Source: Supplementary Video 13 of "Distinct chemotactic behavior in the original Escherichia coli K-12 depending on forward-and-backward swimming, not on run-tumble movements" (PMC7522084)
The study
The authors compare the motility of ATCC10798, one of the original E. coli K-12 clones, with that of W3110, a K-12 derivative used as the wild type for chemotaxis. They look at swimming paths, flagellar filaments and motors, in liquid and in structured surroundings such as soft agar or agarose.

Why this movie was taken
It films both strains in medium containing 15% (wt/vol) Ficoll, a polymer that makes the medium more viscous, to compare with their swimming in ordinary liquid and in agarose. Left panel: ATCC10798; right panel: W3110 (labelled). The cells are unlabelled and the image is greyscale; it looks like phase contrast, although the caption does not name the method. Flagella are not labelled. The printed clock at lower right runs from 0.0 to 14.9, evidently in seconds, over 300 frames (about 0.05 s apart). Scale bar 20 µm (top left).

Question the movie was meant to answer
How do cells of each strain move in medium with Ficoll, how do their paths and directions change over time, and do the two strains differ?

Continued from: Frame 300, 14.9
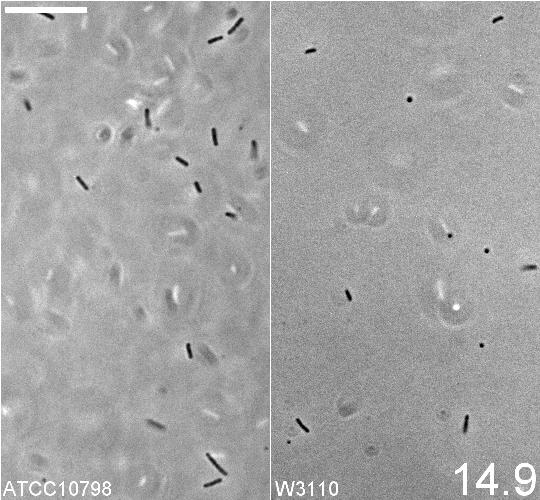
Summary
E. coli* swims by turning motor torque into thrust through bundled helical flagella, and reorients when the bundle is disrupted. In 15% Ficoll, W3110 cells did this throughout, running at about 6–15 µm/s with body wobble. Likely tumbles interrupted the runs, some lasting a few tenths of a second and others most of a second (6.3, 12.5). At least six times a rod instead left with its former rear pole leading, without turning round (7.0, 9.6, 10.9, 11.7, 13.6).

ATCC10798 cells shifted 2 µm or less per interval, but for some these steps added up. The long dividing cell glided about 21 µm along its axis (1.5 µm/s), and a 5 µm upper rod about 27 µm the opposite way (nearly 2 µm/s); neither tumbled or reversed. About a third of the cells followed moved 10 µm or more, the rest turned or wandered locally, and one blurred rod turned nearly twice round in one sense. Fixed spots exclude stage drift, opposed headings argue against flow, and the distances far exceed expected Brownian motion. The dividing cell remained joined.

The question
The movie answers clearly that the strains differ in travel through this medium. W3110 alternates fast runs with sharp turns, curved runs and reversals (7.0, 9.6, 11.7, 13.6). ATCC10798 ranges from slow, persistent, gently curving travel at 1–2 µm/s to turning almost on the spot; comparing 0.0, 3.5, 7.0, 10.9 and 14.9 shows both.

It answers only partly how directions change, because cells leave the focal plane, pitch mimics turning, and tumble rates were not counted. Alone it cannot show what Ficoll changes. In the companion movie in ordinary liquid (Supplementary Video 1), tracked W3110 mostly swam at about 16–27 µm/s and ATCC10798 at 11–20 µm/s over short windows. Ficoll therefore seems to slow W3110 two- to threefold and ATCC10798 much more, though that comparison rests on few cells from separate recordings. In other work, viscosity suppressed *E. coli* tumbles (PMC4938119). Why the strains differ stays open, since flagella and motors are unseen.

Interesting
1. ATCC10798 gliders rocked like metronomes, every 0.3–0.5 s for nearly 15 s, whereas several W3110 runners rocked about every 0.12–0.17 s. If rocking reports body roll, ATCC10798 rotates more slowly and also advances less per turn (roughly 0.5–0.8 against 0.9–1.4 µm). Slow rotation and weak filaments then explain their speed better than constant tumbling. I am confident of the ATCC10798 rhythm, less of the W3110 rate, which 0.05 s sampling could alias. Filming at several hundred frames per second, with stained filaments and bead assays of motor speed, would test this.

2. W3110 rods exchanged leading poles in open medium, one of them twice, and one then ran 11 µm more. The reversals are secure; the mechanism is a guess. In other work a switch to clockwise can lock the hook and flip filaments to the other side of the cell (PMC5703839), and jammed *cheY* mutants can reverse without switching (PMC7326100). Fluorescent filaments in W3110 and a *cheY* mutant, with and without Ficoll, would separate these.

3. Some ATCC10798 rods rocked as regularly as the gliders yet barely travelled. Attachment, filaments pushing against each other, or an unfavourable filament shape could do this; confidence is low. Imaging labelled filaments on tracked gliders and non-gliders would tell.

